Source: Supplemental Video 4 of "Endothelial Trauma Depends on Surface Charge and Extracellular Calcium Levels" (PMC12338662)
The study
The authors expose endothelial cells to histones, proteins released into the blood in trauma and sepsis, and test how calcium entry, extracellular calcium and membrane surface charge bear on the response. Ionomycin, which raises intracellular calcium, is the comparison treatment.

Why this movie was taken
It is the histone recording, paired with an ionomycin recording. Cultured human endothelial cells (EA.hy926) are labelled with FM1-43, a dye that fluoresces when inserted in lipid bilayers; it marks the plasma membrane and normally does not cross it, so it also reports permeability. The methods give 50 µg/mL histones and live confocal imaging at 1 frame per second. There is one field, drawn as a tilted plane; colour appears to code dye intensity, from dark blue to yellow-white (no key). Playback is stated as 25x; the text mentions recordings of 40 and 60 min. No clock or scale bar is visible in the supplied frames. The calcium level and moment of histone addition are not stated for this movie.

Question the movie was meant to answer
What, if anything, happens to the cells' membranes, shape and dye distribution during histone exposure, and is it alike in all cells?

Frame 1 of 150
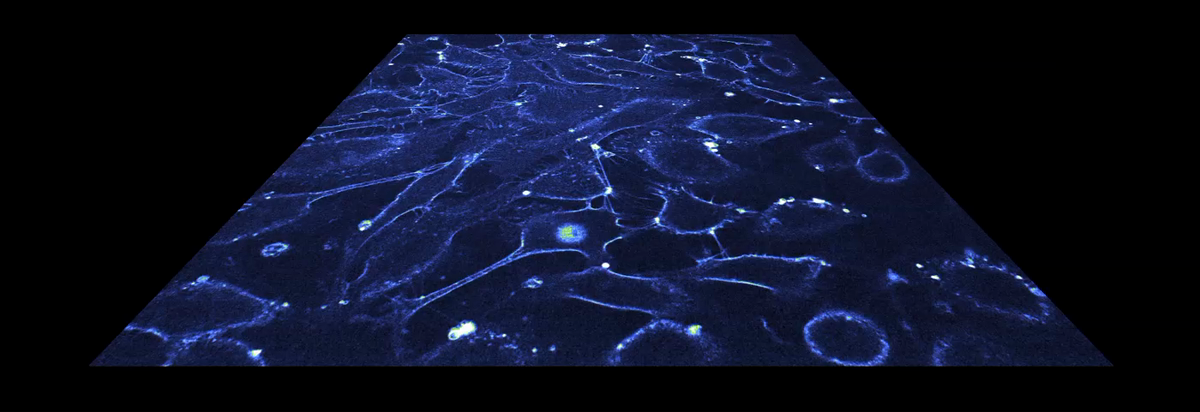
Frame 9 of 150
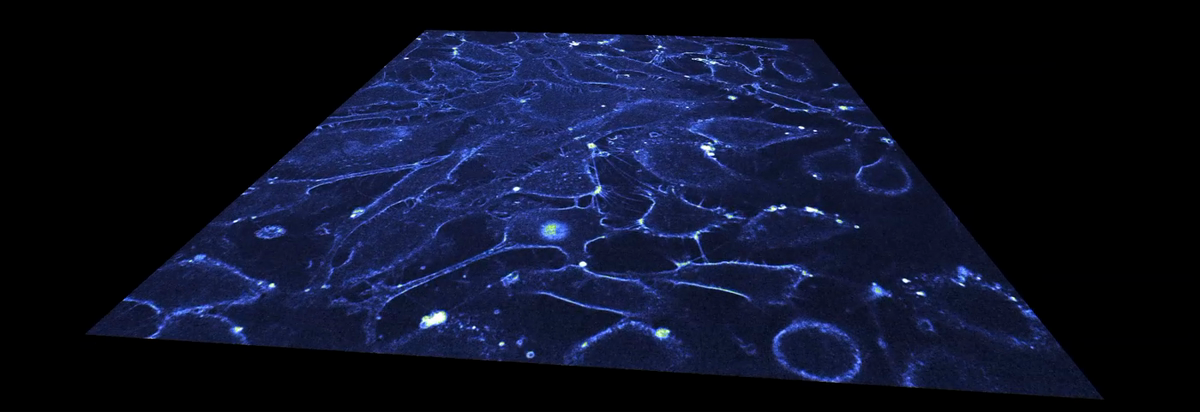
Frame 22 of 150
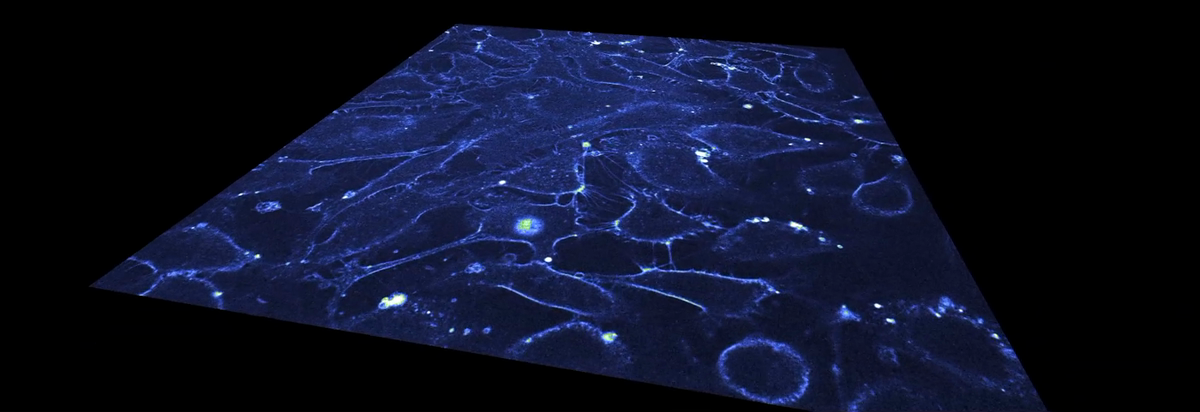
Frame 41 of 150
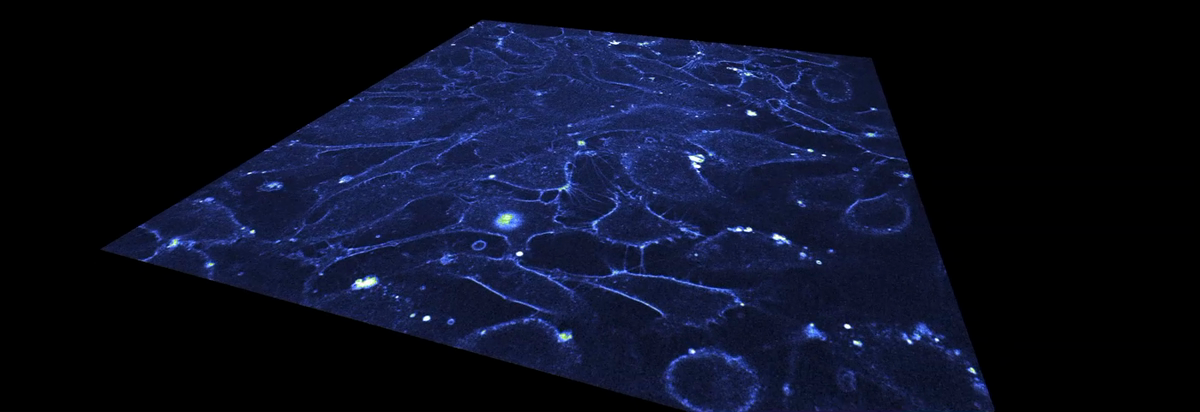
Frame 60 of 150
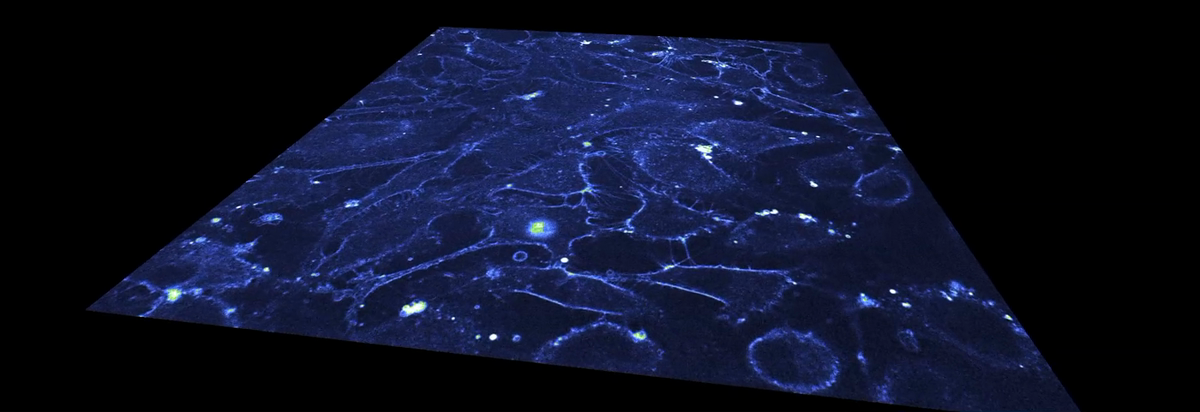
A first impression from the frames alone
Biphasic dye signal: borders dim, then brighten, so a change in lipid order or surface charge may be part of the readout. Seen: borders of rounded and spread cells fade together to about frame 40-56, then borders and bodies brighten through frame 150. Simple bleaching cannot explain the later rise. Established: FM1-43 is cationic and its membrane signal can rise when phospholipids are scrambled, as reported in lymphocytes; histones are cationic and bind anionic lipid. Inference: histones first displace dye from the surface, then calcium-driven scrambling exposes anionic lipid and adds dye without any breach. The notes do not list scrambling among the causes, yet it would alter the permeability reading.

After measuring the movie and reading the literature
Cell-edge dye fades, then brightens; cause open
In one field of histone-treated blood-vessel cells, dye at cell edges faded by about 16% and later brightened at nearly all edges measured, but untreated cells also fade, and whether the brightening is dye leaking in or a change in membrane lipids cannot be told from this movie.

The tests that would settle the cause cannot be run here: there is no buffer-only movie, no raw data, no annexin V or leak dye in these cells and no scramblase block. One test I could run went against my first reading and is given below.

Endothelial cells exposed to histones were followed with FM1-43, a dye that lights up in membranes. The first reader saw borders dim and then brighten, and proposed that histones first displace the dye and that lipid scrambling then brings it back.

The course is real in this one field. After straightening the plane and following borders as they moved, median border signal fell 16%; 22 of 23 segments faded. It then rose to 1.44 times its minimum, with 21 of 23 segments up by over 10%. All ten pairs of frames at matching camera angles are dimmer later. But bodies rose early while borders did not, and cell-free areas also brightened.

The fade does not need histones. Cells in plain buffer are visibly dimmer at 20 and 40 minutes in Figure 2B (by eye, one row). Dye is added just before imaging and another 1 mL of fluid follows. Dilution, bleaching and focus are all possible. Against a general fade, media-14 shows none.

The late rise is harder to assign. Patchy dye uptake is the paper's own result. I first found that borders rose where nearby dye gain was large, but that measure included the borders. With borders and their halo left out, the link vanishes (rho 0.20, p=0.36, 23 segments), and all 6 segments with little surrounding gain still brighten. Supplemental Figure 2 also shows annexin V roughly doubling at this dose, with the whole population shifting, though few cells pass the positive gate. Both leave room for a lipid or charge change. Propidium iodide shifts as well, so leak is not excluded, and dye uptake worsens without external calcium, which does not favour a step driven by calcium entry.

FM1-43 brightening has been read as scrambling in Jurkat cells; extending that to histones and endothelium is an idea here, not a result.

Repeats are weak: media-13 shows the full course but appears to be the same field; media-11 dims and partly recovers; media-10, media-14 and ionomycin media-6 only brighten.

I conclude that the observation is real in one field, the fade is probably not a histone effect, and the cause of the border brightening cannot be told.

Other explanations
1. Histone displaces cationic dye, then lipid scrambling adds dye (first reader). Displacement half, about 8%: histone H3 binds anionic lipids, reduced by Gd3+ or Ca2+ (Fig 5B-C), and in 12 mM Ca2+ histone cells have lower FM1-43 than unstimulated (about 15 v. 20, by eye); but vehicle cells fade too. Scrambling or charge as a real part of the late rise, about 20%: border rise in 6 of 6 low-gain segments; annexin V median about 52 -> 103 at 50 ug/mL and 1.2 mM Ca2+, the whole histogram shifting while only 3.85% pass the PS+/PI- gate (Supp Fig 2); unstimulated FM1-43 higher in 0 than 1.2 mM Ca2+ (about 30 v. 18, by eye); FM1-43 used elsewhere as a scrambling reporter. Against: propidium iodide median also shifts (about 2.2 -> 3.4), so leak is not excluded; dye uptake is worse in 0 mM Ca2+, and annexin V rises there too (about 50 -> 93), so a step driven by calcium entry is not favoured.
2. Photobleaching alone: cannot give the late rise in 96% of points; about 3%.
3. Focus or cell-shape change as main cause: drift up to 3 px, cells round up; but bodies and background do not follow; about 10%.
4. Rendering, angle or coding: 10 of 10 matched pairs against; about 2%.

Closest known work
PMC12338662 (source, opened): same cells, dye, late gain, and PS exposure by flow; border trace and any link between the two are not plotted.
PMC1624827 (opened, FM1-43 passages), nearest: surface FM1-43 brightening in electrically pulsed Jurkat cells read as scrambling; same dye and reading, different cell and stimulus, no early fade. What would be left as new is only the histone and endothelial case, not shown here.
PMC6345885 (opened, FM passages): ionomycin raises reversible FM4-64 binding with TMEM16F membrane expansion, not internalised; related dye, other cell.
PMC13696883 (keyword read, no FM match; abstract): lipid asymmetry loss raises entry of hydrophobic probes.
PMC10231993 (abstract only): TMEM16E/F expose PS in endothelium.

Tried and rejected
Fixed-mask trace: overstated the fade because cells moved. Border-including local gain: gave rho 0.73, circular, withdrawn after the halo-excluded test gave 0.20, p=0.36; my earlier statement that border rise follows nearby uptake is withdrawn. Camera angle rejected. Bright round cell is saturated in part and rose 16%, not a bleaching standard. Media-13 rejected as an independent repeat. One long script gave no output and was rerun. Fig 2B judged by eye only. Search for polycations displacing FM1-43 gave no direct match.

